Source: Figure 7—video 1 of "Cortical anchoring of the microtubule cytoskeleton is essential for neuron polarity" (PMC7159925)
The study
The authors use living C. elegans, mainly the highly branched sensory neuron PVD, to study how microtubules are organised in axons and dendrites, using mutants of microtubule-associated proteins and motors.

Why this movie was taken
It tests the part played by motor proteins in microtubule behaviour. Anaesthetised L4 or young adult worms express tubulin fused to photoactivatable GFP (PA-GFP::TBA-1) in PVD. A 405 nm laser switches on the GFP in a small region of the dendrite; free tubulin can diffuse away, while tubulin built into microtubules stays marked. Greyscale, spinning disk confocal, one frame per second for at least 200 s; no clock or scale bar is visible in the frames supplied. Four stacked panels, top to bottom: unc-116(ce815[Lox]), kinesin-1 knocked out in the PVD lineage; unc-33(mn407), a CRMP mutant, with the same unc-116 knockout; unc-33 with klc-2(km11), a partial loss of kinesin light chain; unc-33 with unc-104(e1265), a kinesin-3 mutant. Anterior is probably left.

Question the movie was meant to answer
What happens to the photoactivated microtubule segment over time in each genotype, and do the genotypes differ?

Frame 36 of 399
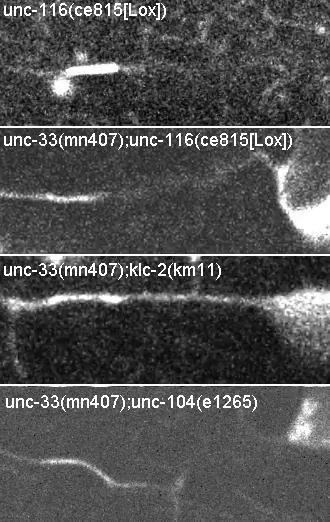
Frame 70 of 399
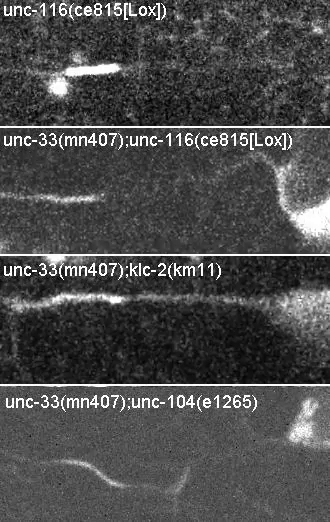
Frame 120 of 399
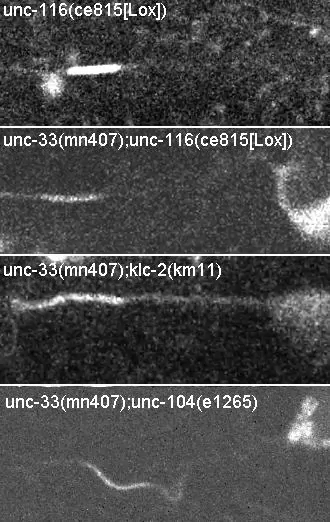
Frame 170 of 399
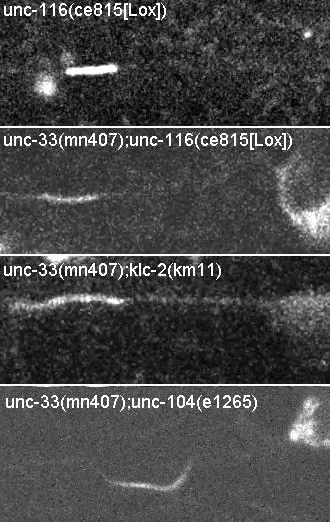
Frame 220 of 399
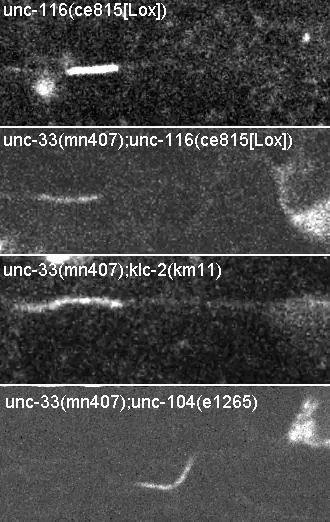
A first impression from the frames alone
Dendrite kinks at the branch as the bundle slips back, then rounds out as the bundle passes. The branch corner deepens into a sharp V or small fold around frames 114-125, while the mark slips backward at nearly constant length. It then becomes a smooth curve by about frames 148-159 as label moves through. Order and place fit a stiff bundle pushed into a corner: compressive load builds, the neurite or polymer buckles, the bundle recoils, then passes and straightens the process. Inference: unanchored microtubules may carry enough force to deform the dendrite. Local muscle or tissue movement is the main alternative.

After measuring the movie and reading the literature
Sliding microtubules buckle briefly at a dendrite branch
In one worm nerve cell whose internal rods (microtubules) have lost their anchor, the labelled rods crumple for some seconds into a V inside a dendrite branch point and then straighten; this is one more example of the branch-point buckling the authors already report, and does not show that the dendrite itself is bent.

Whether the dendrite itself bends cannot be tested here: the movie shows tubulin only, in one neuron and one kink episode. What follows concerns the labelled microtubules.

Without their CRMP/ankyrin anchor, microtubules in PVD dendrites slide, and the paper shows this needs kinesin-1. In panel 4 the photoactivated bundle slides toward the cell body and meets a branch corner. The first reader saw the corner kink and proposed that a stiff bundle bends the dendrite.

The kink is real. Frames are exact pairs, so frames 103-159 are 28 s. The lowest label at the corner moves from rows 86-88 to 94-97 at frames 109-123, returns to 90, dips again to 95 at frames 129-133, and is back at 86-87 from frame 155. I describe a V; an apparent loop was threshold-dependent.

The order differs from the report. The V forms while the mark is forward; its 1.2 um recoil starts at about frame 115-117. Meanwhile a second labelled segment, already round the corner, moves back toward it. The labelled span shortens from 130 to 113 px, at four thresholds, and corner depth follows span (Spearman -0.82 to -0.87). Against this, the relation is weak within frames 111-139 alone, frame 129 contradicts it, and depth barely follows the mark's rear. Projection onto a fixed path also links the two measures. The shaft shows an S-bend of about 0.1 um. Compression between converging parts of the array is the best reading, but force was not measured. Of three corner episodes in this cell, one kinked; the later forward passage and a backward slide were smooth.

The early cytoplasm fill shows a broad triangular branch with a stub. The kinked label lies 84-96% inside it, and at least 97% within 2 px, so buckling inside an existing wide branch is enough. Soma and a neighbouring process shift 0-1 px, although slow soma drift and weak background matches leave local tissue movement possible.

Buckled microtubules appear by eye in 4 of 6 anchor-mutant panels of two other movies (unc-33 and unc-44), are not evident in the 2 unc-119 panels, and are absent in 2 of 2 wild-type panels. The paper already says 'microtubule buckling at branchpoints', and Figure 7A shows the kinked still and converging traces. Motor-driven buckling and kinesin-1 pushing on membrane are known elsewhere.

What is left as new is the timing in one cell. Bending of a mature dendrite by sliding microtubules stays at 10%.

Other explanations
A) The bundle bends the dendrite membrane (first reader's inference): ~10%, 0 of 1 events tested with a membrane marker. For: antiphase shaft bend of ~0.1 um, against same-sign drift in panels 2 and 3; label 1-2 px outside the early outline at f117. Against: the branch already had room; the bend is below optical resolution; the fill is a single still.
B) Body-wall or local tissue movement: ~12%. For: animals are anaesthetised, not fixed; soma y centroid drifts ~3 px over f41-215; background tiles gave up to -3 px at weak correlation 0.4-0.8, and the left-neurite tile (+3 to +7) is contaminated by the mark. Against: soma tile 0-1 px, neighbouring process 0-1 px; drift is slow, while the corner dips twice and returns.
C) Change of focus or an out-of-plane fold: ~3%; cannot be excluded from one plane.
D) Encoding artefact: excluded as cause; regular exact pairs.

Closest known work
Nearest: PMC7159925 (source; opened): same neuron and mutant class, states microtubule buckling at branch points with MAPH-1. Left over here: one PA-GFP example in unc-33;unc-104, with timing relative to sliding.
PMC6842214 (opened): review; motor forces as potential cause of microtubule buckling and curling in axons, and loops on collision or pinning in gliding assays; not C. elegans dendrite branches.
PMC4739764 (opened): kinesin-1 sliding pushes microtubule ends against the membrane and deforms it in young Drosophila neurons; not mature branch points.
PMC5298879 (opened): spectrin-mutant C. elegans touch neurons buckle from body movement; whole axon, external cause (supports rival B in kind).
PMC7904166 (opened): UNC-33 and microtubule bundles; word search found no buckling passage.
PMC9730755 (abstract only): kinesin-driven bending of bundles in vitro.

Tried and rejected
Loop claim dropped: holes depend on threshold and occur outside the event. 'Span fully recovers' dropped: it recovers at f125-127, then shortens again with the second dip. Automatic path tracing merged mark and arm segment after f145, so later lengths were not used. Background tile matching was weak and partly contaminated. Fill-width test at the shaft (4-5 px for both fill and mark) cannot separate dendrite bending from bundle movement. The unc-33 bow in Fig 6-video 2 leaves the early fill, but a bright spot there also moves, so it is not evidence of dendrite bending. Panels 1-3 are weak controls: static marks, no bundle passing a branch; panel 3 and panel 2 shaft positions drift 0.3-1.2 px.

